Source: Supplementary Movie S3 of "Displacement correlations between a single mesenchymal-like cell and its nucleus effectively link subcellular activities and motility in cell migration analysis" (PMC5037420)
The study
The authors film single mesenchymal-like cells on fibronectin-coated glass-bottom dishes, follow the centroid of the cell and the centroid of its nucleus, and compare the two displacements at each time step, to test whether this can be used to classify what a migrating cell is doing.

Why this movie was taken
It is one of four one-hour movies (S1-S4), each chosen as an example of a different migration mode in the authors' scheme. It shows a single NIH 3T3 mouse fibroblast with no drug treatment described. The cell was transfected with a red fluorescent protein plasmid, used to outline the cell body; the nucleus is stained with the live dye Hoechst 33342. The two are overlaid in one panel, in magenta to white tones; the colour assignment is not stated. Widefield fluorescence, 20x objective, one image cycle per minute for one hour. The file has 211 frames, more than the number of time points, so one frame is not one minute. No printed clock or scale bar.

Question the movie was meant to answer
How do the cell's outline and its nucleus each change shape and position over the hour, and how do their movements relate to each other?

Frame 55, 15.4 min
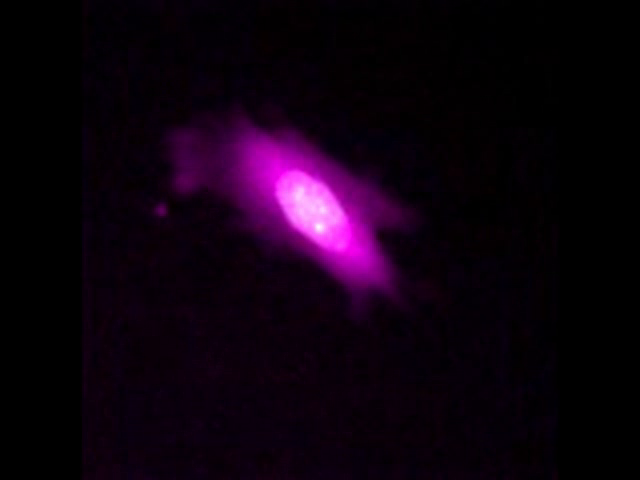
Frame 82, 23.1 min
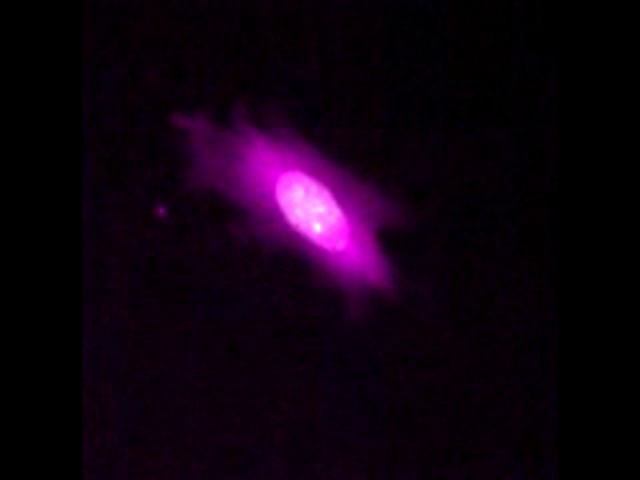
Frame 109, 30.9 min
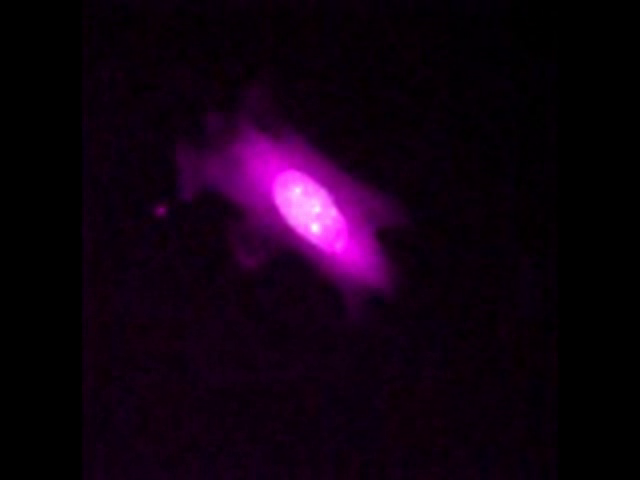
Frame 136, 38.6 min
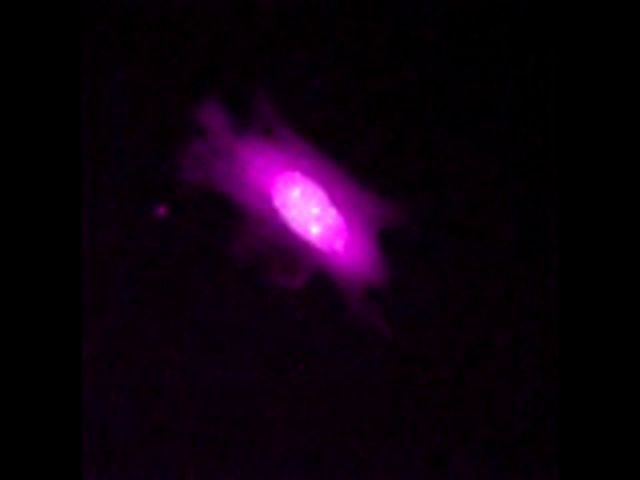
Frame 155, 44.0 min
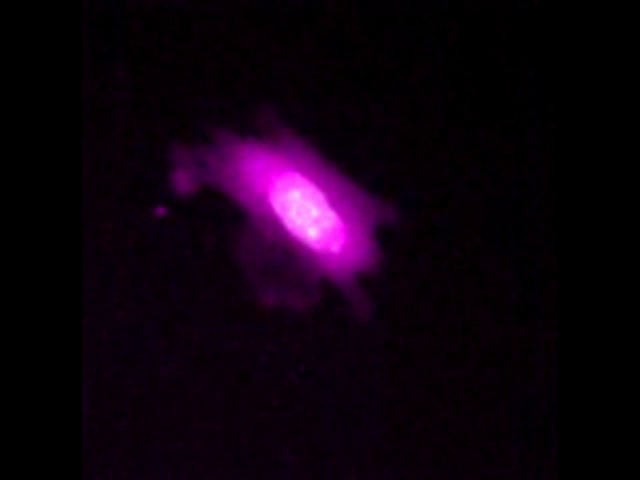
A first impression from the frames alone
Protrusive activity seems to alternate between two corners of the broad end, each reactivating about every 15 min. Seen: RFP-filled bright lobes, rims or knots appear at A around 12-14 min, B around 20.6, A around 27-29, B around 34-36, A around 41-44, B around 51-53, A around 57-58. The seven episodes fall in strict alternation, and each corner returns to nearly the same position. The notes describe these events as separate trials and do not mention the order or spacing. Known: fibroblasts can extend competing protrusions, and antiphase side-to-side edge oscillations occur in some other crawling cells. Inference: two persistent sites may compete for actin, Rac activity or tension, with each collapse permitting the other to protrude. This would make the probing an oscillator rather than random. Seven episodes picked by eye in one cell could still be chance, and the types of feature differ (rim, knot, swelling, fork).

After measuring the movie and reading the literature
Fibroblast pushes out two neighbouring corners in turn
In one of five filmed mouse fibroblasts, two neighbouring corners of the same end pushed out in turn, seven bouts in a row, at roughly 15-minute intervals per corner; this order looks real, but is only moderately beyond chance.

What cannot be tested comes first: the film carries one cytoplasmic marker and a nuclear dye, so competition for actin, Rac or tension is untested, and only one cell shows the pattern (1 of 5 movies).

Within that cell the first reader's observation holds. A polar kymograph shows patches of protrusion alternating between a lower corner (A) and an upper corner (B) of the broad end, in edge position and RFP. From minute 9 to 60 the dominant corner goes A, B, A, B, A, B, A: seven bouts of 5-10 min, near 15 min per corner. The result survives changes of origin and threshold, and a debris speck stays still.

The statistics are moderate. From minute 7 on, the corners are anticorrelated (r about -0.4 to -0.6; p 0.014-0.034). Over the full hour, including a start with no lobes, p rises to 0.13, and a search over all sector pairs gives p=0.033, weaker than my first 0.007. Noise able to resonate is not excluded.

The details also differ. The upper site shifts by about 20 degrees after its first bout. The first A-to-B change is one sheet whose active corner slides upward; the second is a new lobe emerging as A retracts. At the end both corners are out.

The simplest inference is that each lobe is a failed lamellipodium, after which that edge rests and its neighbour is freer to protrude. A lateral wave restarting at A is a serious rival, and chance remains possible.

In S2, broad-end lobes pulse together about every 21-23 min. A flank sector there runs opposite to the end (r=-0.52, p=0.013), but on viewing it is body outline, not a second lobe. S1 and S4 show no pair, though the injection control shows S4's negative is weak. S5 has irregular protrusions at opposite ends.

The paper says such cells probe in all directions and its supplement calls protrusion directions random. Fig. 2 uses outlines 20 min apart and a summed map, and Fig. S2 tests nuclear motion and CN angle, not edge position. The nearest known result is antiphase lamellipodia at opposite ends of melanoma cells. What is left as new is the same-end, neighbouring-corner form in one fibroblast. The next step is the same kymograph on the paper's 50 one-hour movies.

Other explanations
1. Lateral protrusion wave: pulse starts at A, travels toward B, restarts at A. For: slide in cycle 1 and drift 168->202 deg in A3. Against: B2 begins as a separate lobe, B3 after a gap at 236 deg. Probability 0.27; it needs no mutual inhibition.
2. Chance order of independent pulses of similar length. For: a movie screened for something notable, 7 bouts, full-hour p=0.13. Against: p=0.033 with sector search, stable over origins and thresholds. Probability 0.23.
3. Imaging artefact (drift, brightness, threshold, focus). Against: speck still; global brightness (up to 38% change) cannot move two neighbours oppositely. Probability 0.03.
4. Passive pivoting of one sheet between two anchored corners. For: A recurs near one place. Against: B moves. Untestable without adhesion or traction data. Probability 0.02.

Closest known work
Nearest: PMC5436877 (opened; models Park et al. 2017, seen only through it): melanoma cells on fibronectin-coated post arrays, two lamellipodia at OPPOSITE ends in antiphase, explained by competition plus slow ECM feedback. Same: antiphase competing lamellipodia, fibronectin. Left as new: two corners of the SAME end, about 7 um apart, in one 3T3 fibroblast on flat glass.
PMC2668753 (opened): Dictyostelium split pseudopods alternate right/left about 3:1, every ~15 s. Differs: amoeba, far faster, translocating.
PMC3914813 (opened): excitable transient lamellipodia, whole cycles about 10 min, lateral waves, frequent fibroblast protrusions. Differs: no two-site alternation in passages read.
PMC7380942 (opened): Rac/Rho oscillation and front-to-rear waves. Differs: no corner alternation in passages read.
PMC3310873 (abstract only), PMC6705860 (abstract opening only): alternating pseudopods; zigzag microglia.

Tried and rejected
Drift, brightness, threshold artefacts: rejected. Strictly fixed sites: rejected for B. Full mutual exclusion: rejected. True oscillator: not established (AR(2)). My own first p=0.007 weakened to 0.033 on re-run; full-hour fixed-sector p=0.13. Link to narrow end or flank sheet: no matching cycle. S2 flank/end pair p=0.013: real outline antiphase, but not two lobes on viewing. S2 has whole-contour jumps near 5, 12 and 37 min.

